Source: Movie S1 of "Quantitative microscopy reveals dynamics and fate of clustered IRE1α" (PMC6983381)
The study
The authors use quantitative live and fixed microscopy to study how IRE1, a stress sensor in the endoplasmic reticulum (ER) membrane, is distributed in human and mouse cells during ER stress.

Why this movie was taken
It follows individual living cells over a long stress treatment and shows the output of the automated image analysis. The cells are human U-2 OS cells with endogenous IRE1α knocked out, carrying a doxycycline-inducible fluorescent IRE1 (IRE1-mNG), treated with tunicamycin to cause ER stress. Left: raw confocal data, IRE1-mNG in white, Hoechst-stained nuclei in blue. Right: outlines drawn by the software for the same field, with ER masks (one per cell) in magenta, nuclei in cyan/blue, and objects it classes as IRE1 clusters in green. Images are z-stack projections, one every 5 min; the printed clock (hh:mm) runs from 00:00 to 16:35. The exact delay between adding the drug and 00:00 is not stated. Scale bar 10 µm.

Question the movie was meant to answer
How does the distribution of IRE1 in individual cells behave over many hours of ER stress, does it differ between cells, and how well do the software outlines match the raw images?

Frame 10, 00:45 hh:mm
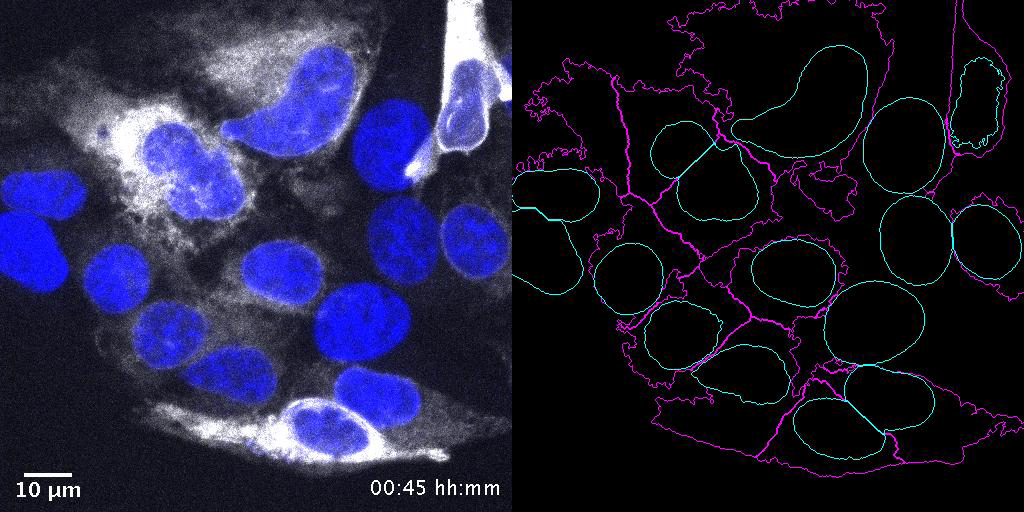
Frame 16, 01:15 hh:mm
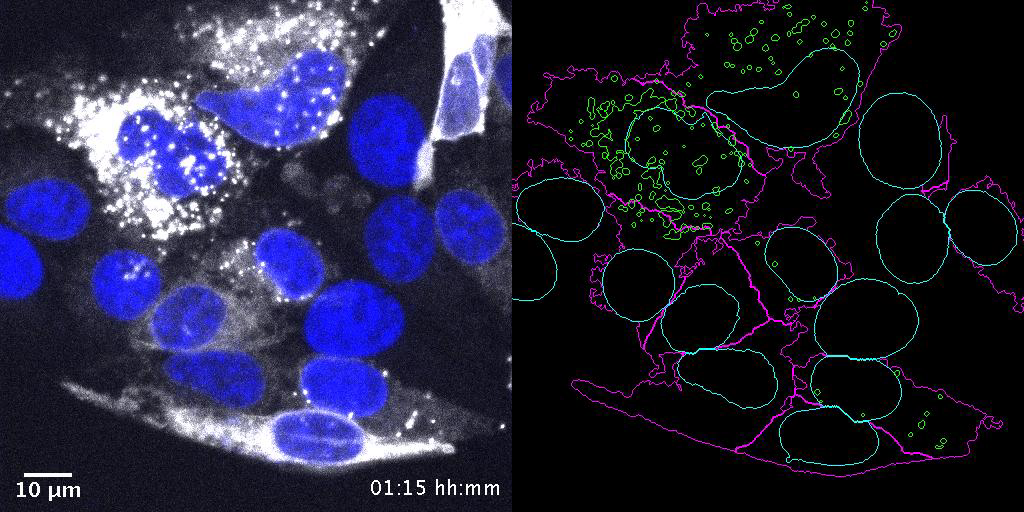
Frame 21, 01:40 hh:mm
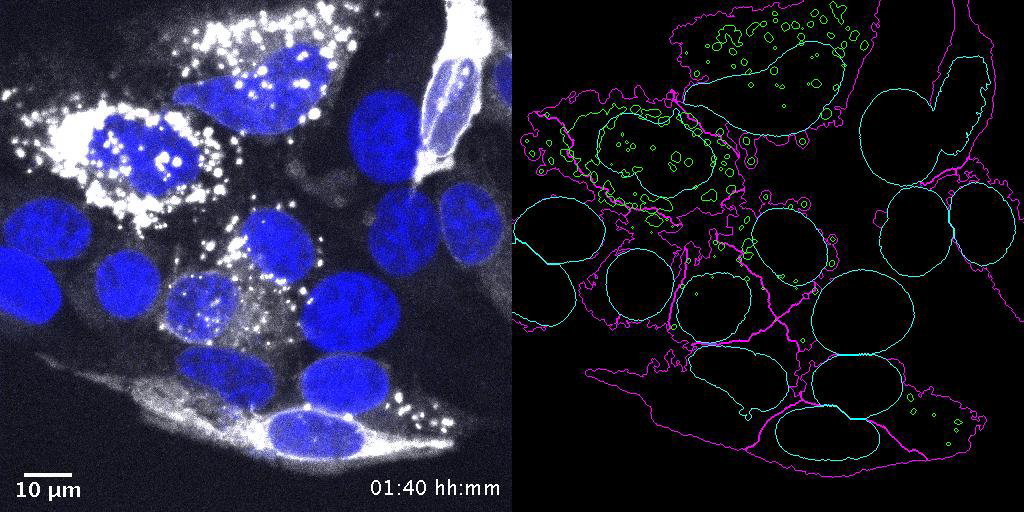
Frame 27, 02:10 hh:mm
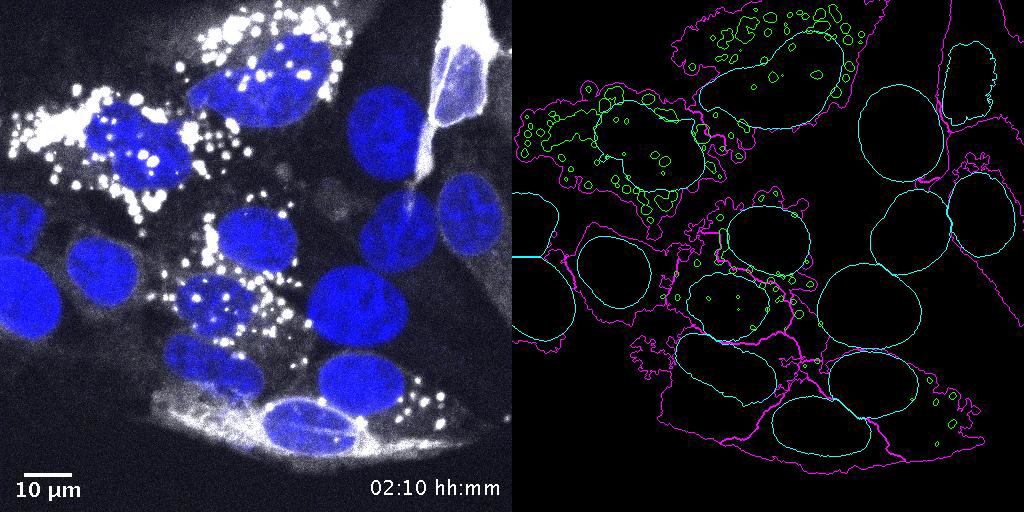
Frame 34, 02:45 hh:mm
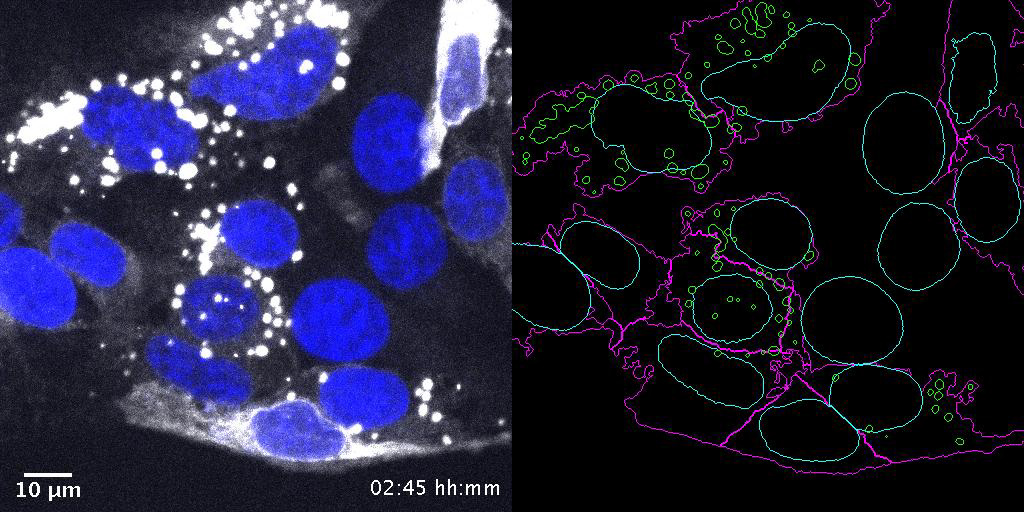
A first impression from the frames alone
Diffuse IRE1-mNG rises around the nucleus before clusters appear, in three cells with different onset times. Frames: in each of these cells the perinuclear ER haze brightens first, then puncta appear abruptly (about 00:50, 01:35 and 04:20), then the haze over the nucleus thins. Inference: each cell may climb to a local saturation level and then condense, so staggered onset would reflect how fast each cell reaches it. This refines the notes' threshold idea with a repeated pre-onset rise. ER contraction or thickening could raise the haze without more protein, and the two brightest cells do not follow the rule.

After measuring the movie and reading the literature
ER haze brightens before IRE1 clusters appear
In six tracked human cells under ER stress, the even ER glow of the stress sensor IRE1 climbed before bright clusters appeared, and in five of the six it then fell by very roughly half; the glow at which clusters appeared differed about threefold between cells, and why it rises was not tested.

What could not be tested comes first. There is no ER marker, no raw intensity, no stress reporter, no varied doxycycline and no second movie of cluster onset. Why the glow rises is therefore open.

What is seen: when these cells are given tunicamycin, IRE1 gathers into bright clusters in the ER. In 6 of 6 cells whose onset could be timed, including the three the reader named, the even glow near the nucleus rises before the first puncta, over about 45 minutes to two hours. In one named cell the rim brightens but the wider ring does not. In four cells the rise is already under way at the first frame. Five of six then lose 37-66% of the haze; the third named cell loses only about 10%, so the reader's last step is weak there.

It is not a lamp effect: during one cell's rise six others stayed flat, although a seventh, which did not burst, also rose. Against specificity, rises of the same size occur in 5-18% of windows away from onset.

More protein or bunched ER? In cells 3, 7 and 8 the lit area changes little or grows while the summed signal rises 1.5 to 2.7-fold. That favours more IRE1-mNG; in the other three cells it cannot be judged.

The proposed cause, climbing to a saturation level and condensing, is partly supported. Brighter cells cluster earlier (Spearman -0.89, six cells, post hoc), and haze falls as clusters fill. But the onset level varies 3.2-fold, three of six cells later exceed their own onset level and three do not, and other cells brighten with scattered puncta and no loss of haze. A single fixed level is not supported, though uneven cell geometry could hide one. Field signal doubles over the movie, so continued transgene expression may be all the rise is.

The paper describes asynchronous clustering and late release to the ER; its Fig. 2 and Fig. 3 do not show the diffuse pool over time, and no such plot was found in the text read. The nearest known work, PMC11480506, ties clustering to expression and to a threshold lowered by unfolded peptides. What is left as new is the single-cell time course in six cells. The loss of haze sits oddly beside the paper's mean of about 4-5% clustered, but clipping and masking prevent a verdict. The authors' pipeline already measures median ER intensity per cell; aligning its trajectories to first cluster would decide the matter.

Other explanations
1. General rise of IRE1-mNG through the movie, not causally tied to clustering (about 45%; compatible with the best explanation). For: field mean doubles (32 to 67 units, clusters and cell spreading included); cells 4 and 10 rise more than fivefold with few puncta and no collapse; pooled windows are not exceeded. Against: early rises are cell-specific and 5 of 6 cells reverse at onset.
2. ER gathering round the nucleus or cell thickening without more protein (about 25% as main cause). For: cells move, images are projections, no ER marker; cells 2 and 6 cannot be judged and cell 7's footprint shrinks 10%. Against: summed signal rises in cells 3, 7 and 8 with near-steady footprint. The sum is nucleus-centred and can take in neighbours.
3. Stress alone sets onset, haze a bystander (about 25%). Stress was not imaged; untested.
4. Local saturation at one fixed level (about 10%). Against: 3.2-fold spread. Not excluded, because geometry and display scaling could hide a common level per ER area.
5. Post-onset fall produced by the mask, which removes the brightest ER around clusters (about 15% as main cause). For: the mask grows with puncta number. Against: thinning is visible by eye in cell 8 and also occurs over the nucleus.
6. Blur from unresolved puncta (under 10%): in cell 8 the rise is smooth and spans 90 minutes before resolvable spots.
7. Focus, bleaching, lamp or display artefact (under 5%): neighbours asynchronous; background 19-21 units in frames 1-110. Hoechst sharpness does drift (3.4 to 5.7, about frames 10-22), so small focus changes exist.

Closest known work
Nearest: PMC11480506 (passages opened; Kettel et al. 2024): same tag and dox-inducible design in MEFs; expression rises with doxycycline, clustering monitored at different doses, threshold lowered by unfolded peptides and crowding in vitro. Same idea that amount plus stress sets clustering. Left as new here: the time course of diffuse IRE1 inside single cells aligned to their first clusters (6 cells), not found in the passages read.

PMC6983381 (opened, source): same movie; asynchronous clustering and late return to the ER, no pre-cluster diffuse time course found.

PMC9217131 (passages opened): IRE1-GFP forms large clusters only at high expression; compares cell lines, not one cell through time.

PMC9217129 (passages opened): endogenous-level IRE1-HaloTag forms no large clusters, visibly high expressers do; suggests clustering depends largely on expression level.

PMC5699868 and PMC8203841: search hits only, not opened.

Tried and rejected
Nuclei from the drawn cyan outlines failed; replaced by blue-minus-grey segmentation with tracking, checked by overlay. One run returned nothing and was rerun. A check stopped at its last lines; field checks were redone in a check. Footprint totals of cells 0 and 2 jump when the watershed splits their lobed nuclei, so they are not used, and their ring values share some of this noise. Cell 1 is contaminated by a saturated neighbour and cell 12 is saturated. A fixed saturation level was tested and not supported. The pooled window test did not make the pre-onset rise exceptional. An earlier wording, that cell 8 exceeds its onset level while its clusters vanish, was cut back: fading is seen by eye, but spots were still counted at the haze maximum and levels after frame 110 were not measured. Cluster fraction is not quoted because clusters are clipped.

